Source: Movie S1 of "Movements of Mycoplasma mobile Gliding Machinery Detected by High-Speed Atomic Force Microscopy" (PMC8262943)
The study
The authors fix living cells of M. mobile, a flask-shaped parasitic bacterium about 0.8 µm long that glides on solid surfaces and has no peptidoglycan layer, to glass and scan them in buffer with a fine vibrating probe (tapping mode), to study the gliding machinery.

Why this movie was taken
It is the low-magnification search step before closer scanning. The strain is a gli521 (P476R) mutant activated for binding; for scans at this rate the glass was treated with poly-L-lysine and glutaraldehyde. No drug treatment is stated. There is no fluorescent marker: the orange scale is the AFM surface image, presumably brighter where the surface is higher (no colour bar is given). Single panel, 3 by 3 µm, 100 by 100 pixels (about 30 nm per pixel), each frame scanned left to right and bottom to top. One frame per second, clock printed from 0 to 16 sec. No scale bar.

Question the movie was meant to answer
Can an immobilized cell be located on the glass by HS-AFM, and what does it look like at this scale?

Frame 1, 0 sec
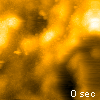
*Mycoplasma mobile* is a wall-less bacterium: without peptidoglycan, only a soft membrane with its surface proteins and an internal scaffold hold its flask shape. Other work places the gliding machinery at the neck, where hundreds of Gli349 "legs" catch sialylated oligosaccharides on the surface and Gli521 "cranks" pass on force from internal ATP-driven motors related to F1-ATPase. Gliding cells travel at about 2 to 4 µm per second. Here the binding-activated Gli521 mutant is fixed to coated glass, probably through its charge and glutaraldehyde crosslinks, so the probe can find a cell and trace its surface.

The material is crowded and appears held down. A raised, elongated body runs diagonally near the centre with a crest roughly 0.3 to 0.4 µm long, and taller bodies at both sides are cut off by the scan edge. A freely gliding cell would move most of its length while being scanned, so these coherent outlines favour attachment, though one frame cannot prove it. The central ridge exceeds one 0.8 µm cell, so it may include neighbours or debris, and I cannot yet assign head, neck or tail. At 30 nm per pixel, individual legs and motors are out of reach; low areas beside tall bodies may partly reflect the probe losing contact.

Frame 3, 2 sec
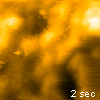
The bodies on the glass stay pinned: the central body, its crest and the taller bodies at both edges keep their outlines and spacing over three successive scans. At 2 to 4 µm per second, a gliding cell would have travelled 4 to 8 µm by now and left this 3 µm field, so the earlier inference of attachment is much stronger. Stillness does not show that any motors have stopped, because crosslinks could hold a cell whose motors still turn over ATP, and it does not show that these low bodies are cells rather than stuck debris or coating.

Small round bumps, about 100 nm across, also keep their places along the central body's margin, so they are real surface features, perhaps membrane blebs, vesicles or adsorbed material; they are too large to be single legs. The central crest and the left body look slightly lower, but several separate bodies fade together, which suggests a change in probe tracking or height scaling rather than cells deflating.

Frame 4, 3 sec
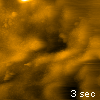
The attached bodies almost certainly remain fixed; the scanned window is moving across them. The central body with its crest, the neighbouring body with the blunt end, the hollow between them and the small bumps on its rim all shift the same way, keeping their order. Independently gliding cells would not carry the hollow and bumps along. The shift grows from almost nothing where the scan begins to about 0.9 µm at the bumps, recorded later, as expected if the operator repositioned the window during the scan; rapid drift is less likely. The central body's flatter slant is therefore probably shear from that motion, not a wall-less cell bending.

The tall body beside the central one has left the field, and a new, very tall object enters at the opposite edge. Height rescaling to that object could explain why everything else dims together, so collapse need not be invoked. Newly exposed ground carries granules, possibly vesicles or debris. No body yet shows a clear flask outline, so none can be named a cell.

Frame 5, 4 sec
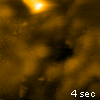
The surface material stays fixed to the glass while the scanned window moves on, bringing a much taller object, possibly an intact *M. mobile* cell, further into view. The hollow, rim bumps and granules all shift the same way and keep their order, which gliding by separate cells would not produce. The shift is unequal, about 0.6 µm where the scan begins but 0.25 to 0.3 µm at the rim bumps. Early-scanned parts are catching up, and the central body and its blunt neighbour slant more steeply again, supporting shear rather than bending.

The tall object tapers toward a corner with a sharp summit, but the edge cuts it off, so it could also be an aggregate. Everything else fades together, consistent with height rescaling rather than deflation. Given this contrast, the lower bodies may be flattened cells, remnants or uneven coating. The central ridge's two rounded lobes do not reveal a head or neck.

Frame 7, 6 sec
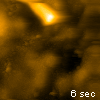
The attached material is not gliding. It stays pinned to the glass while the search window moves over it in steps. In the first second, early-scanned granules shift about 0.5 µm and the tall object's summit only about 0.1 µm. In the next, the central body and lower granules stop while the summit and nearby granules move about 0.35 µm. This pause and restart within a scan fits operator repositioning better than steady drift. The granule cluster caught at the restart looks jagged, probably from distortion rather than rearrangement.

The tall object's taper at 4 sec was only one end: it is a ridge at least 0.7 µm long, close to the 0.8 µm of one *M. mobile* cell, making it the best cell candidate so far. Its far end is still unclear, and probe lag may soften its trailing flank, so I cannot yet name head, neck or tail, or exclude an aggregate. Another raised body is entering at the near side.

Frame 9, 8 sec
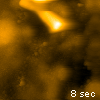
The attached bodies and granules still hold their places on the glass while the search window advances, with no sign of gliding. In the first second the central body and lower granules shift about 0.4 µm and the tall summit only about 0.1 µm; in the next, they shift about 0.15 and 0.2 µm. Such uneven movement again fits operator repositioning. The cluster that looked jagged at 6 sec is a group of separate round bumps again, so the jaggedness was scan distortion.

The bright ridge now continues into a lower, blunt-ended arm, and another very tall object enters just beyond it. The whole complex spans about 1.4 µm, nearly twice one cell. The ridge may still be a single *M. mobile* cell with a second lying against it, but one drawn-out cell or an aggregate would look the same. The abrupt step between ridge and arm travels with them but lies parallel to the scan lines, so probe tracking may exaggerate it, and it cannot be read as a cell boundary or neck. No complete flask is visible yet.

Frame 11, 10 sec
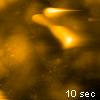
The attached bodies and debris show no gliding: the ridge, arm, granules and broad low body all shift together by about 0.2 to 0.4 µm each second, keeping their order, as the search window moves on. In the first second the shift is fairly even, which alone could be drift. In the next it falls from about 0.4 µm in the early-scanned granules to about 0.2 µm at the late-scanned arm, as if the window were slowing during the scan; that favours repositioning.

The arm's blunt tip is now fully in view. Arm and ridge together span about 1.5 µm, and window motion in this direction should slightly shorten them, not stretch them. A narrow arm widening into a taller body suggests a flask, but the length is nearly twice that of one 0.8 µm *M. mobile* cell. Two wall-less cells end to end, a stretched cell or an aggregate all remain possible.

The very tall neighbour is a rounded body, possibly a cell end-on or a clump. Its thin spike follows the scan line, and a small bump nearby now trails similarly, so this is probably probe lag, not a cell tail.

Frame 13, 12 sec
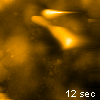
The ridge and its arm stay firmly held to the glass, and with the search window nearly halted, fixed material should look just this still. Ridge, arm and granules shift only about 0.03 to 0.05 µm in two seconds, where free gliding would cover 4 to 8 µm. Attached Gli349 legs or crosslinks could hold a cell this way, so its motors may still be working unseen.

Ridge plus arm still measure about 1.4 to 1.5 µm, so that length is not stretch from window motion. The ridge alone, about 0.9 µm, remains near one *M. mobile* cell; the slimmer arm could be a second cell or a drawn-out extension of the same membrane. Its broad, tall end and narrowing toward the waist are now seen with little shear. The step between them still lies almost along the scan line, so probe tracking may still exaggerate it.

The very tall neighbour shifts sideways about 0.05 µm more than the arm, mostly in the last second. It does not move alone: the sideways shift grows along the final part of the scan, from almost nothing at the waist to about 0.09 µm in the last lines, where other low material is carried along. The body is therefore probably not tilting; the window seems to start moving again as the scan ends.

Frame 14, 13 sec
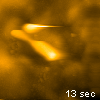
The ridge, arm and tall neighbour stay attached to the glass as the search window moves again after its pause. The granules, scanned early, shift about 0.4 µm, the ridge summit about 0.65 µm and the arm tip about 0.75 µm. That growth with scan order points to window motion, not gliding. The sideways part of the shift now runs opposite to that of the earlier search, while the whole scene still moves as one, which suits an operator steering the scan better than steady drift.

The ridge looks longer and more parallel-sided, and the summit-to-tip distance grows by about 0.1 µm. Its sideways shear follows the window's motion, so a soft cell need not be stretching, and the broad end seen while the window was nearly still, at 12 sec, is the better guide to its shape. The waist between ridge and arm persists, but could be a contact between two cells or a thin part of one.

The neighbour keeps its place beside the arm to within about two pixels, as fixed material should. The ground brightens broadly, probably from height rescaling.

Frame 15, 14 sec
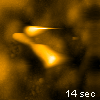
The ridge and its arm remain fixed to the glass, and the ridge regains its broad end as the search window nearly comes to rest. Since 13 sec the early-scanned granules have shifted about 0.4 µm, but the ridge summit and arm tip only about 0.1 µm. Combined with the previous second, granules, summit and tip have all moved roughly 0.8 µm, as expected for one attached scene scanned while the window moved. Gliding would not even out this way.

The broad end reappears when motion is small, so the parallel sides at 13 sec were shear rather than a change in the cell. The ridge now tapers from this end to the waist over about 0.85 µm, fitting one flask-shaped *M. mobile* cell, although probe width and lag may broaden its end. If so, the waist would be the head side, but the arm beyond still brings the total to about 1.4 µm, so two touching cells or one drawn-out cell remain possible.

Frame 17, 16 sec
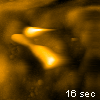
The ridge and arm stay attached to the glass and keep their form over three nearly stationary scans. They shift only about 0.05 µm in two seconds, together with the granules and the tall neighbour, so this is shared slow drift or residual window motion, far below the 4 to 8 µm of free gliding. Crosslinks or bound Gli349 legs could hold them; whether the motors run remains unknown.

Because the broad end, taper and waist persist with so little window motion, they are probably real relief rather than shear. The ridge remains the best candidate for one *M. mobile* cell, about 0.85 to 0.9 µm long, but with the arm the length is still about 1.45 µm, leaving two touching cells or one drawn-out cell open. The search has therefore found an immobilized, cell-like body, without resolving its gliding machinery.

The neighbour's spike shortens by about 0.15 µm while its rounded body keeps its form, supporting probe lag over a cell tail. Only the last-scanned strip looks newly sheared, suggesting that the window may be moving again.

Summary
*Mycoplasma mobile* has no peptidoglycan wall, so membrane, surface proteins and an internal scaffold give it its flask shape. From other work, ATP-driven internal motors act through Gli521 cranks and Gli349 legs at the neck, moving the cell at 2.0 to 4.5 µm per second [PMC6935860]. No gliding is seen here. From 0 to 2 sec the low, crowded bodies stay in place. From 3 to 10 sec ridge, granules and hollow cross the field in the same order, with uneven shifts that mostly follow scan order, so the search window probably moved over attached material. A much taller body enters at 3 to 4 sec, its slimmer arm by 8 sec, and the whole outline is inside the field by 9 sec. Motion pauses at 11 to 12 sec, resumes with its sideways direction reversed and shears the body at 13 sec, then nearly stops from 14 to 16 sec. The broad end, taper and waist, seen in the pause, return and persist. Crosslinks or bound legs could hold the cell; motor activity cannot be judged.

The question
The movie answers partly. It shows that HS-AFM can find an immobilized, cell-like body: it enters at 3 to 4 sec, is complete by about 9 sec, and holds its form at 14 to 16 sec, when free gliding would have carried a cell out of view. At this scale it is a smooth, raised ridge about 0.85 to 0.9 µm long, broad and tallest at one end and tapering to a waist, which fits one flask-shaped *M. mobile*. An arm beyond the waist brings the total to about 1.45 µm, so single-cell identity and head position remain unproven. Legs, cranks and motors are not resolved at 30 nm per pixel.

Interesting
1. The body continues past its waist as a lower, slimmer arm (9 to 16 sec). It could be a second cell, a dividing cell or a drawn-out membrane; in other work, *M. mobile* cell bodies lengthened when pulled while bound to glass [PMC4937208]. I am confident of the shape, but not of its cause. Closer scans from several directions, with membrane and DNA stains, would test this.

2. Clusters of round bumps, about 100 nm across, lie fixed on the ground (8, 16 sec). They may be vesicles or blebs shed by wall-less cells, or medium or coating aggregates. In the same paper's closer movie of a cell edge, the surface beside the cell also carries separate rounded particles, though smaller, about 30 nm across at half height. The bumps' reality is fairly certain, their identity is a guess. Cell-free coated glass and immuno-electron microscopy for membrane proteins would separate these.

3. Broad, low bodies fill the early field and still surround the much taller ridge at the end (0 to 16 sec). Some may be cells flattened or lysed by the charged, crosslinking glass, which would matter for judging whether the machinery is intact. My confidence is low, since coating could look similar. Calibrated heights, a viability dye and varied poly-L-lysine or glutaraldehyde would test it.

